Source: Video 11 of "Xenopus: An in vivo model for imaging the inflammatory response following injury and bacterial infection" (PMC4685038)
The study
The authors wound the fins or tails of living, anaesthetised transgenic Xenopus laevis larvae, with or without bacteria, and film and track fluorescently labelled myeloid cells.

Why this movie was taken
It examines labelled cells at a blood vessel far from a wound. A lurp1:GFP larva (about stage 50, when fin vessels are well developed) received a biopsy punch wound (0.3 mm punch) in the ventral fin, without added bacteria. The wound lies to the right, about 1 mm outside the field. Single panel: grey is transmitted light; green is GFP, which marks most myeloid cells (granulocyte-like and macrophage-like). The thick red line in the first frame is a drawn mask marking a capillary, not fluorescence. Thin coloured lines are computed cell tracks; their colours only separate cells. Printed clock: 130 to 179 min after wounding. The methods give z-stacks flattened every 2 min, but the exact interval between these frames is unsure. Scale bar 100 µm.

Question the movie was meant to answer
What do labelled myeloid cells at a capillary far from a wound do, and does their movement have any preferred direction?

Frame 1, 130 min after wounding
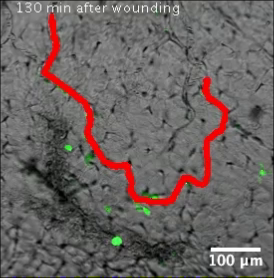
The ventral fin is two thin epidermal sheets around a loose, watery matrix, where sparse mesenchymal cells appear as small dark, often branched bodies. The dark granular band below the capillary is probably pigment. By this stage capillaries perfuse the fin, so blood can deliver leukocytes directly into it, alongside myeloid cells already resident in the matrix. In other vertebrates, leukocytes responding to injury slow on activated endothelium, crawl along it, squeeze out, then migrate interstitially by extending a leading edge and contracting the rear.

Here lurp1:GFP marks most myeloid cells without separating granulocyte-like from macrophage-like ones. The test is whether wound cues reach a capillary about 1 mm away strongly enough to recruit or steer these cells, or whether they merely patrol.

At 130 min, roughly ten labelled cells or fragments are scattered through the tissue, with several gathered at the capillary's lowest bend. That grouping could reflect cells leaving the blood, adhering to the wall, or residing around the vessel; the drawn mask hides the lumen, so this frame cannot decide. Some cells are compact and rounded, while one on the wound-facing side is irregular, with apparent extensions that suggest active probing. No mass accumulation is evident, and direction cannot yet be judged.

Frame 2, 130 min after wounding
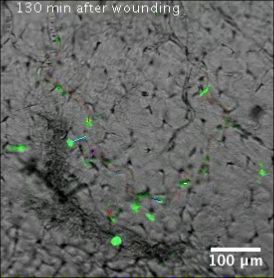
Myeloid cells line much of this capillary, and several are crawling beside it rather than being swept along in the blood. With the mask gone, labelled cells appear along both arms as well as the lowest bend, including a spindle-shaped one about 30 µm long at the top of the wound-side arm. My earlier count was therefore too low, and the cluster at the bend was partly an effect of what the mask hid.

Two tracks begin at the vessel and end in the matrix on the side away from the wound, as if two cells had just crossed the wall. One frame earlier, however, labelled cells already lay in the matrix within about 12 µm of both track ends. The tracks therefore probably joined different cells, and no exit was seen. Other cells move roughly 10 to 25 µm toward the fin's pigmented band or along the bend, probably by amoeboid crawling. The clock still reads 130 min, so speeds are uncertain.

The large round cell and the irregular wound-side cell barely shift, so motility is uneven. These few short tracks diverge, with no shared heading toward the wound yet.

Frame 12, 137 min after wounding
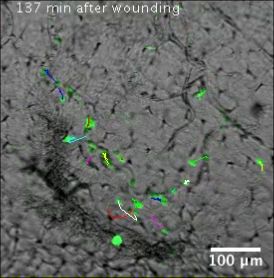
Myeloid cells around the capillary are mixing three behaviours: arrest at the wall, crawling through the matrix and turning back. Their headings still conflict. By 132 min a large elongated cell had appeared along the left arm, and it has only jittered since, as if delivered by blood and caught on endothelium; lumen or outer wall cannot be told apart. One cell below the bend crawled about 40 µm obliquely toward the wound, roughly 6 µm/min, an amoeboid pace. Inside the wound-side arm, a track suggests a cell left the vessel, but a faint cell was already in that place while another sat on the arm at 134 min. The faint one probably just brightened there, so this is not evidence of exit.

Below the bend, a cell turned back toward the vessel, though its track may have swapped with a close neighbour's. The cell at the pigment stretched from round to wedge-shaped, probably polarising with little net travel. The irregular wound-side cell, which I called nearly stationary, has now shifted about 20 µm, mostly across the wound axis, and drawn in some of its processes. The large round cell remains still. This looks more like local searching than directed recruitment.

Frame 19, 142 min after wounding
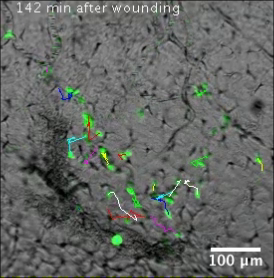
Myeloid cells are now moving off the capillary at several points, but into matrix on both sides of it. On the left arm, a cell that had sat at the wall since 130 min, higher up than the elongated one that appeared at 132 min, bulged toward the wound side by 139 min. By 140 min a compact cell lay free in the matrix beside an elongated one still at the wall. This fits escape through endothelium, but two overlapping cells moving apart would look the same.

Another cell left the bend obliquely, and a neighbour crawled about 30 µm outward and slightly toward the wound. Below the bend, one cell kept its earlier wound-side heading, while another curved farther away. The pigment-side cell turned and crawled about 30 µm along the band, and the cell just inside the wound-side arm crept back toward that arm.

At 139 min, brief labelled streaks in the vessel nearer the wound probably mark blood-borne cells, so perfusion can still supply newcomers. Some cells persist toward the wound, but the reversals suggest any guidance here is weak.

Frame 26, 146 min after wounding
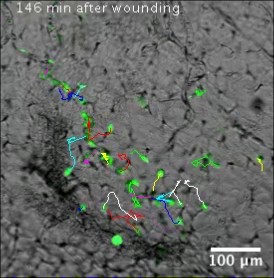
Several myeloid cells are now persisting toward the wound, though others still move away. The compact cell that separated from the left arm advanced about another 25 µm wound-ward, so it is clearly free in the matrix, although its route out of the vessel remains unproven. Inside the bend, what looked like one cell resolved into two: one elongated and crawled about 40 µm toward the wound, while the other curved back toward the capillary. These were probably overlapping neighbours.

Cells on the wound-side arm also gained ground obliquely wound-ward, while two on the far side kept heading away or along the pigment. This hints at a bias, but cells leaving this side of the vessel would move that way even without a cue.

At 144 min, labelled material stretched along the bend, and by 146 min elongated bodies lined the upper left arm. They are probably blood-borne cells deformed in the narrow lumen. The large round cell remains still.

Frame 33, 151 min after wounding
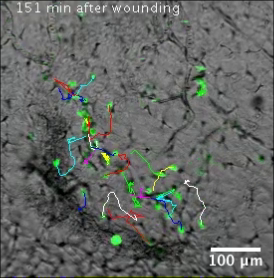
Myeloid cells crawl persistently for several minutes at a time but keep choosing different headings, which weakens the wound-ward bias I suggested. The elongated cell inside the bend ran straight for about another 45 to 50 µm obliquely toward the wound, roughly 10 µm/min, and a neighbour turned wound-ward for about 30 µm. The compact cell from the left arm, however, turned sharply and ran about 45 µm alongside the vessel. Others moved across the wound axis, farther from the wound, or from the pigment back toward the capillary. Persistence therefore probably reflects each cell's own stable front-rear polarity, with any shared wound gradient weak.

Along the left arm, cells still cluster at the wall, and one advanced along the bend, possibly outside the lumen. The elongated bodies on the upper arm vanished within a minute, supporting blood-borne passage. At 151 min labelled bodies flashed through the vessel at the top of the wound-side arm, with dark blood cells beside them, as at 139 min. They passed a compact cell that has held its place there since 130 min. The irregular cell nearer the wound has rounded and dimmed since about 145 min, having withdrawn its processes or left focus.

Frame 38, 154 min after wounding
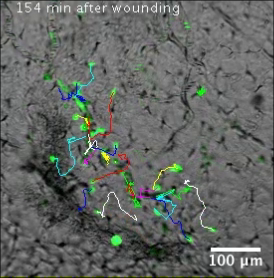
Myeloid cells leave this capillary on both sides within the same few minutes, so emigration itself looks undirected. One left-arm cell, already just off the wall, shifted about 13 µm farther from the wound, while a rounded neighbour stretched out from the wall on the wound side, probably pushing a leading edge into the matrix.

Cells already in the matrix remain divided. Two beyond the bend advanced about 25 to 30 µm, one turning wound-ward and the other oblique to the wound axis; others ran parallel to the left arm or away from the wound. The elongated cell inside the bend met its wound-side neighbour and the two became inseparable. They may be touching or only overlapping in depth, so the end of one track does not show that a cell stopped.

At the top of the wound-side arm, the flash of label was gone within one frame, leaving the same compact cell that sat there before. Cells therefore passed it without any sign that one stopped. Elongated bodies briefly lined the left arm again, and streaks appeared in upstream or neighbouring vessels, so labelled cells probably still circulate.

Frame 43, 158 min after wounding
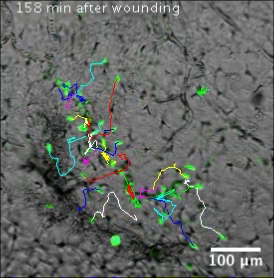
Myeloid cells that come into contact here separate again within minutes, so the contacts are not seeding clusters. The pair that merged inside the bend resolved by 156 min: both kept moving wound-ward, the lower one slanting toward the wound-side arm. On the left arm, the body I read as one cell extending a leading edge proved to be at least two, which diverged about 25 µm apart on the wound side. Another cell near the foot of the left arm rounded up into view, then stretched off the wall, probably polarising to leave.

In the matrix, a cell from the upper left arm swung from running beside the vessel to about 28 µm wound-ward, but the compact cell that left the arm at 140 min kept going about 30 µm alongside it. Two cells beyond the bend still advance obliquely, while others crawl about 20 µm away from the wound. Turning and persistence of this kind suit searching guided weakly at most, at roughly 5 to 8 µm/min. The elongated bodies on the upper left arm cleared by 156 min, again consistent with transit in blood.

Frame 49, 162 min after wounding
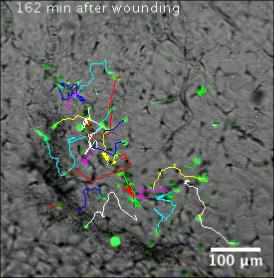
Myeloid cells are now spreading outward from this capillary in almost every direction, as undirected searching would produce. Over about 4 min, two cells on the far side crawled 35 to 40 µm away from the wound, while two beyond the bend gained 25 to 35 µm wound-ward; these opposite runs have similar speeds, roughly 6 to 10 µm/min. Inside the bend, three cells advanced wound-ward or obliquely so. The cell from the upper left arm, however, gave up its wound-ward heading and turned back about 28 µm toward the compact cell, which had nearly stopped.

Shape follows motility: beyond the bend, an elongated cell moved about 20 µm and rounded up, probably losing its front-rear polarity. Its neighbours came together and now cannot be separated.

Labelled signal along the wound-side arm thinned, so cells there may have crawled off, washed on in blood or left focus. Compact bodies also appeared below that arm and nearer the wound; the one nearer the wound came up faint and brightened in place, so it probably rose into focus in the matrix rather than arriving by blood.

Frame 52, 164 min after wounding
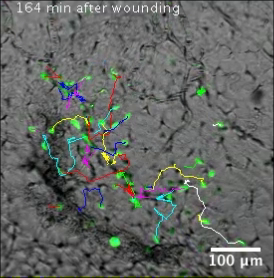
Myeloid cells keep leaving and dispersing without a shared heading, and cells that touch still separate. On the upper left arm, one cell stretched off the wall into the wound-side matrix. Lower down, a rounded cell elongated and shifted about 10 µm away from the wound, probably establishing a front and rear as it began to crawl.

Among cells farthest from the wound, a close pair split, one continuing away and the other turning back along its own path. Beyond the bend, two cells that had merged also resolved, one moving wound-ward and the other across the axis. Three more, including one approaching the vessel nearer the wound, gained 10 to 20 µm wound-ward, so a mild bias on that side remains possible. The cell that turned back has now reached the compact cell from the left arm.

Labelled bodies in the left arm changed position and shape within a minute, fitting passage in blood; the zigzag track upstream probably links different passing cells rather than one crawler. The stationary cell at the top of the wound-side arm and the large round cell stay put.

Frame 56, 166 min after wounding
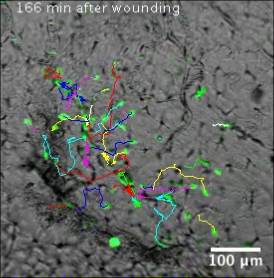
Myeloid cells are fanning out along established headings, with wound-ward movement now more common but still not shared. On the far side of the left arm, the cell that had elongated at 164 min ran about 25 to 30 µm away from the wound in under 3 min, supporting the idea that it was polarising to crawl. Farther out, one cell also moved away, while another kept backtracking.

On the wound side, at least five cells near the left arm gained 10 to 20 µm wound-ward. Outward spread alone could produce that fan; more telling, three cells below the vessel and along the pigment also moved or turned wound-ward. Yet one cell beyond the bend turned across the axis, so any cue seems weak.

The compact left-arm cell and the neighbour that turned back to it remain inseparable. The stationary cell at the top of the wound-side arm lengthened in place, probably probing. Brief streaks in upstream vessels fit continued passage in blood.

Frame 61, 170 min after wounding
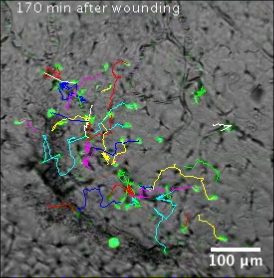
Myeloid cells keep dispersing from this capillary in opposing directions, so the broader wound-ward trend has not become shared guidance. On the left arm's far side, the recently polarised cell gained another 30 µm or so away from the wound, and the cell farthest out about 20 µm, while their neighbour kept backtracking along its own earlier path beside the pigment. On the wound side, several cells advanced 15 to 28 µm wound-ward at similar speeds, roughly 4 to 7 µm/min. Two of these met, which probably explains one ended track, and a cell inside the bend turned across the axis.

Below the bend, one cell crawled back toward the capillary as labelled bodies spread from the wall to meet it, so traffic near the vessel runs both ways. The sharp jump in a track beside the pigment probably switches between two cells.

Labelled signal in the left arm thinned by 168 min, and a brief bright body appeared in an upstream vessel, fitting continued passage in blood. The stationary cell at the top of the wound-side arm reshaped its extensions without travelling, probably still probing.

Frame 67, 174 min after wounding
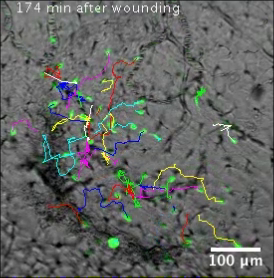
Myeloid cells are still turning independently, and a cell that had paused at another vessel has now left it. This cell crawled wound-ward out of the matrix to the vessel nearer the wound, stayed against it from about 165 to 170 min, then by 172 min moved off and travelled about 30 µm, mostly across the wound axis. Cells can therefore come to a vessel from the tissue and leave again, so a cell at a wall need not have just emerged from the blood.

Several leaders continued wound-ward by 20 to 35 µm. However, two others on that side turned across the axis, one doubled back, and another ran about 30 µm back toward the left arm before merging with cells there. The two farthest from the wound also turned across the axis. This favours persistence with individual turning over a strong shared cue.

Below the bend, the cells that had met separated: one crawled about 35 µm toward the pigment while another stayed near the vessel. A rounded cell that had long held still in the matrix stretched out, probably polarising. The stationary cell at the top of the wound-side arm extended a long process without travelling, still probing. Brief labelled bodies upstream fit continued passage in blood.

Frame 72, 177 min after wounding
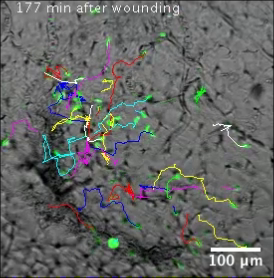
Myeloid cells on the wound side are advancing more consistently. At least eight gained about 15 to 28 µm along or obliquely toward the wound, roughly 5 to 9 µm/min. More telling than outward spread, the cell that left the wound-side vessel turned wound-ward, as did one farther below the bend, and two along the pigment moved obliquely that way. A wound-ward cue is therefore becoming more likely. Yet the cell farthest from the wound ran about 26 µm farther away, one wound-side leader kept crossing the axis, and another turned across it.

Near the foot of the left arm, a round cell elongated by 175 min and crawled about 20 µm wound-ward, so departure still follows polarisation. A compact labelled body showed at an upstream vessel fork at 177 min only, as expected of a cell passing in blood. The stationary cell at the top of the wound-side arm shortened its long process, consistent with reversible probing.

At the bend, much apparent label vanished in one step, but that was a drawn track being removed. The cells that had spread from the wall there had already crawled off or dimmed, so little label now remains at the bend.

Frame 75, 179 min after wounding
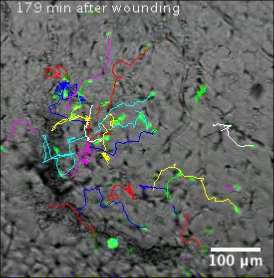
Myeloid cells end the movie still crawling and polarising individually, but their movement as a group leans toward the wound. Just inside the bend's wound-side wall, a rounded cell stretched wound-ward by 178 min. By 179 min most of its label lay about 18 µm farther on, as expected if a leading edge extends before the rear contracts, although a second cell brightening beside it would look similar. A neighbour beside the left arm also elongated as it moved obliquely wound-ward.

The cell that left the wound-side vessel and one above the pigment each gained about 15 µm wound-ward. In contrast, two upper leaders moved mainly across the axis, an inner cell turned across it to form a chain with neighbours, and the farthest cell kept leaving.

Label at the upstream fork was gone by the next frame, fitting blood transit. The stationary cell still probed in place. Since about 171 min, roughly four in five clear 2 min displacements had a wound-ward component. Over the whole movie, 47 of 63 sustained runs did, and 30 lay within 45° of the wound direction against 4 pointing straight away. A modest shared bias therefore sits on top of individual turning, well short of mass recruitment. Without an unwounded comparison, geometry or a distant cue could both produce it.

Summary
Myeloid cells at this perfused capillary mix three behaviours: brief passage in blood, lingering at the wall, and amoeboid crawling in the matrix. At 130 min the drawn mask hid most of them; through 146 min, cells lined both arms and the bend while several separated into the tissue. Elongated bodies that filled the vessel and cleared within a minute or two (146, 154 min) and single-frame flashes (139, 151, 177 min) probably marked blood transit. Rounded cells repeatedly elongated before moving off, so polarisation precedes crawling. Crossing of endothelium was never resolved, and the early tracks that seem to leave the vessel probably join different cells. One cell also came to a vessel from the matrix, paused about 5 min and left (160 to 172 min). In zebrafish, leukocytes can travel along the outer surface of vessels (PMC7604347), so a cell at a wall need not have just emerged. Sustained runs averaged about 5.5 µm/min, with bursts near 10. Cells that touched usually separated without building a cluster. By 170 to 179 min some had travelled over 100 µm, the bend held little label, and the upper left arm still held a group.

Two irregular cells should be kept apart. The branched one nearest the wound at 130 min rounded and dimmed at about 145 to 148 min and was gone by about 160 min. The probing cell sat at the top of the wound-side arm from 130 min to the end.

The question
Labelled cells linger at the capillary, detach and disperse individually (146, 158 and 170 min). They share no single heading, but their movement has a modest preferred direction. Of 63 sustained runs, 47 had a wound-ward component, and 30 lay within 45° of the wound direction against 4 pointing straight away. Movement across the axis was about equal both ways. Cells starting below the bend leaned wound-ward (10 of 14), which outward spread alone would not predict; those starting beyond the left arm did not (5 of 11). A capillary nearer a wound, filmed in the same study, gave a similar lean (35 of 44), so this one is not clearly less directed. Runs can be fragments of one cell, and no unwounded larva is available. A distant cue, a tissue guide or the layout of the vessel could each contribute.

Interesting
1. At least two cells on the far side of the left arm retraced their paths (162 to 179 min), while most wound-side cells kept going. The pigmented region could impede them, or a weak cue could turn them. The looping is fairly clear, though one track there switches cells; the cause is unknown. Compare turning in unwounded fins and with the wound on the opposite side.

2. Compact cells travelled, whereas the cell at the top of the wound-side arm stayed within about 10 µm for 49 min while its labelled outline roughly doubled, from about 270 to 580 µm² (130 to 179 min). These may be granulocyte-like and macrophage-like behaviours, or two states of one type. Confidence is low, from one main example. Add a macrophage-specific marker and photoconvert single cells.

3. Wound-ward steps were most frequent after 171 min, about four in five, against just over half at 154 to 163 min. A slowly arriving cue could do this, as could loss of cells moving the other way. Confidence is moderate for the trend, low for the cause. In zebrafish, loss of TLR2 or MyD88 weakens the directional persistence of leukocytes starting more than 200 µm from a wound (PMC7917198), so blocking that pathway here, beside an unwounded fin, would test it.

